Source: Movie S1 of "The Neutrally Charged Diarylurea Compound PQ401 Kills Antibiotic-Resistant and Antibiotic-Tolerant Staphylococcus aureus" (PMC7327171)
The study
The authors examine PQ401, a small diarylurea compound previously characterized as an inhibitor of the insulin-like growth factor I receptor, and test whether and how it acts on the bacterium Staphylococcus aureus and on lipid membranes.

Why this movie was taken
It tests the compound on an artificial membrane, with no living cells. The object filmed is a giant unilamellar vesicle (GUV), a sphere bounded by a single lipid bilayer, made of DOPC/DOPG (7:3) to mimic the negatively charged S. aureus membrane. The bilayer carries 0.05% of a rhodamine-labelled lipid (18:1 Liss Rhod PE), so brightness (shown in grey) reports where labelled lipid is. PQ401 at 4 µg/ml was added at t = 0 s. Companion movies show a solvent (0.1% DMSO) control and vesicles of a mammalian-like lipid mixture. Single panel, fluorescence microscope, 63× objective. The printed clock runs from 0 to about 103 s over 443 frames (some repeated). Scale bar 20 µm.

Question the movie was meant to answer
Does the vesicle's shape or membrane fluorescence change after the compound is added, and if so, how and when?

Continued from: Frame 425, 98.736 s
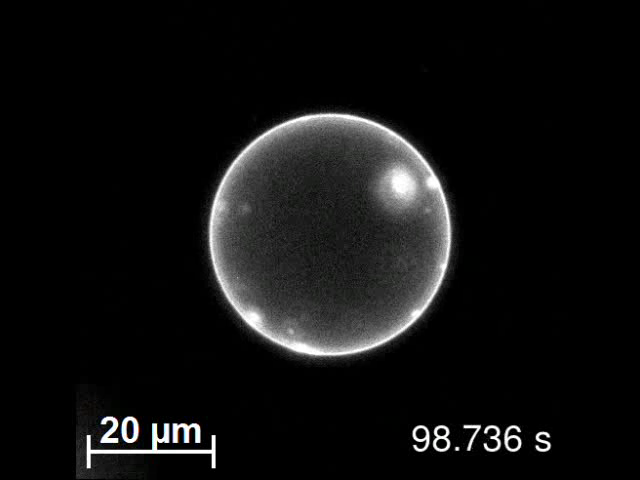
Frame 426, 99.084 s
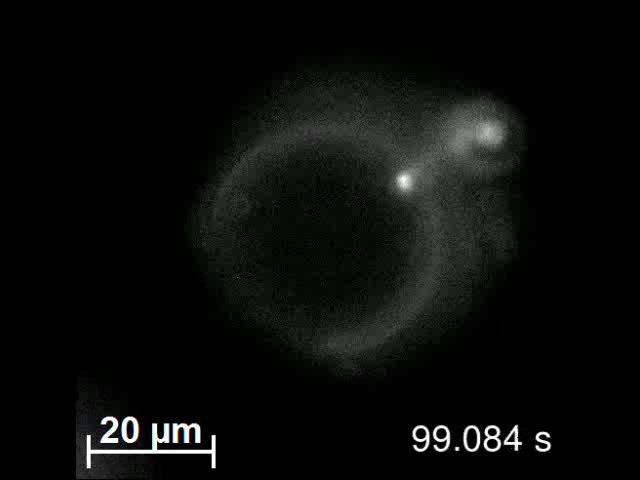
The membrane ruptures here, as far as this movie can show: within about 0.35 s the sharp, continuous rim is gone, leaving a dim, irregular annulus that spreads several micrometres beyond the old outline. Total recorded fluorescence falls by about 40% and the signal across the centre to roughly a third, as expected if the membrane above and below has been lost. Defocus fits poorly, since it should spread a hollow shell's light into its centre without removing it, and a neighbouring out-of-focus object brightens smoothly with no jump.

The frame seems to catch the collapse part-way. A faint arc lies a little inside the former rim, so the sphere probably shrank as it emptied. Lipid still forms a compact focus almost exactly where the large patch lay, joined by a haze to a blurred body about 11 µm outside the former rim, as if the patch were being carried out with the retreating sheet.

Probably the bilayer weakened until a pore grew faster than edge tension could close it. In electroporated charged vesicles, a higher anionic fraction lowers edge tension, and bursting completes within a few hundred milliseconds by turning the sheet into buds and tubes (PMC8188222). Storing lipid at local sites did not prevent sudden failure. PQ401 is the likely cause, but the frame reports only the lipid.

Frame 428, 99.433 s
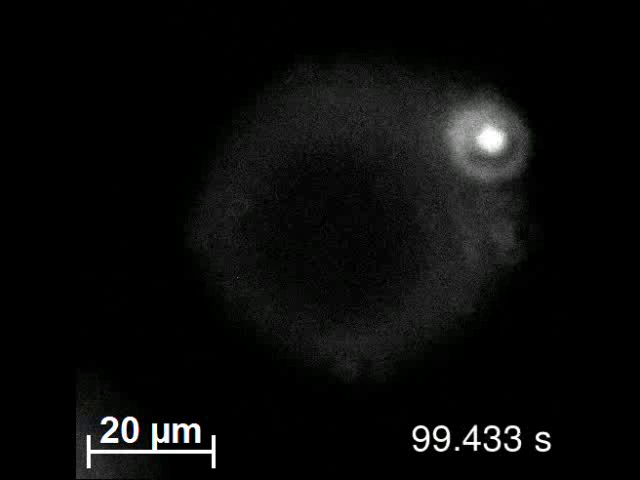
The vesicle's failure now looks complete: the closed sheet does not reseal, and its lipid is consolidating beside the former sphere. The last dim trace of the old rim has faded into a broad, ragged haze about 50 µm across, around a still dark centre, so rupture has become much more likely than a brief focus jump.

The outer body barely moves but brightens into a core about 4–5 µm wide, inside a fainter ring about 13 µm across. The compact focus at the old patch site is gone. It may have been pulled into the outer body, about 15 µm away, or the previous frame may have blended images from before and after the burst.

Probably the pore outgrew repair and the exposed edges drew the sheet into a crumpled mass, with fragments forming the haze. The ring could be a small resealed vesicle or simply a defocus halo. PQ401 remains the likely trigger, pending the solvent control.

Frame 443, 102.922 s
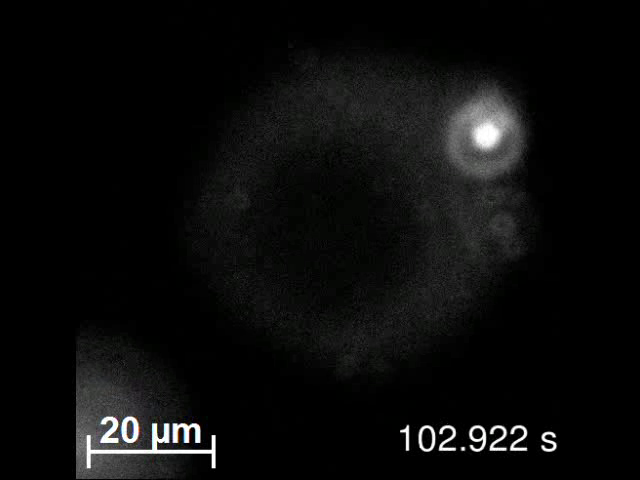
The lipid left by the rupture at 99 s settles into a nearly static arrangement, so the bilayer does not reseal into a visible sphere. Over 3.5 s no sharp rim returns, the centre stays dark and the recorded signal remains at about half its value before the burst. The bright body keeps its core and surrounding ring, about 12 µm across, so its consolidation was essentially over by 99.4 s. Only its upper edge changes, drawing into a short point, perhaps a lipid tail or a second blurred body.

The hazy annulus, about 50 µm across, neither disperses nor contracts. Faint ringlike sites at its left, right and lower edges stay in place apart from about 1 µm of common drift, whereas free fragments should scatter more. The left one still lies where a focus sat before the burst, while those on the right lie far outside the old outline, so the material was spread unevenly rather than merely blurred. Probably the collapsed sheet adheres to the chamber floor or remains linked as folds and tubes that are too fine and too far from focus to resolve.

A broad glow also advances from the lower left, probably another out-of-focus vesicle or lipid mass. PQ401's role still depends on the solvent control.

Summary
The vesicle is a protein-free model of the anionic *S. aureus* membrane, so any specific response to PQ401 must come through the lipids. For about 23 s the sheet stayed a smooth 38–39 µm sphere. The signal across its face then began to fall, and from about 27–39 s labelled lipid gathered at small sites, the first of them outside the rim. By 45 s a diffuse lipid mass and small projections lay outside the lower-left rim, one of which resolved as a stalk with a bright tip at 52–54 s. From about 42 to 55 s the sphere slowly widened, to about 2% above its starting size. Between 55.8 and 56.5 s it abruptly contracted to that size; the outer lipid largely vanished and a large out-of-focus patch appeared on the vesicle's lower face. A brief pore that vented the lumen and resealed is the likeliest reading. The sphere then held its diameter for 42 s while the patch and rim sites slid over it. By 99.1 s the rim was gone; lipid collapsed into a bright body and a static, ragged haze, so the vesicle almost certainly ruptured.

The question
Both shape and fluorescence change after PQ401 is added. Lipid-rich sites are absent at 0 s, begin at about 27–39 s, and are clear at 51.984, 67.684 and 84.780 s. Shape changes three times: slow widening by about 2% up to 55 s, sudden contraction at 56 s, and loss of the sphere at 99.084 s, when total recorded signal falls by about 40% and the centre to a third. A focus change would spread that light rather than remove it. In the companion solvent control the same kind of vesicle stays closed for 348 s with a steady diameter, no growing rim sites and no comparable fading of its face, although soft patches and a few faint specks are already present there at the start. Mammalian-like vesicles stay intact for 300 s with 4 or 10 µg/ml PQ401. This supports a PQ401 effect that depends on lipid composition, but one vesicle per condition and differing image settings limit the claim. Pores, and the structure of the lipid sites, are not resolved.

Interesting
1. The sphere contracts within about half a second at 56 s, and its outer lipid is replaced by a patch on its face. Swelling to a tension limit, venting and resealing would explain both. I am confident of the contraction and moderately sure of a pore, because flattening of the vesicle could also change its outline. A soluble lumen tracer and confocal stacks would decide it.

2. The first event is survived and the second is not. PQ401 may go on lowering the cost of a pore edge, adding to the low edge tension of anionic membranes (PMC8188222). This is a guess. Edge tension measured from pore closure at several doses would test it.

3. The sites move independently, and the large patch crosses the vesicle's face at roughly 0.2–0.5 µm/s, tightening as it nears the rim. They probably slide on a fluid bilayer. I am moderately sure, because rigid rotation fails but depth is unknown. Three-dimensional tracking in still chambers, with FRAP for lipid mobility, would test this.

4. Visible change starts only after about 23–30 s. Slow delivery and a threshold amount of bound drug are both possible; I cannot choose between them. Rapid perfusion at several doses, with a co-delivered soluble dye, would separate them.

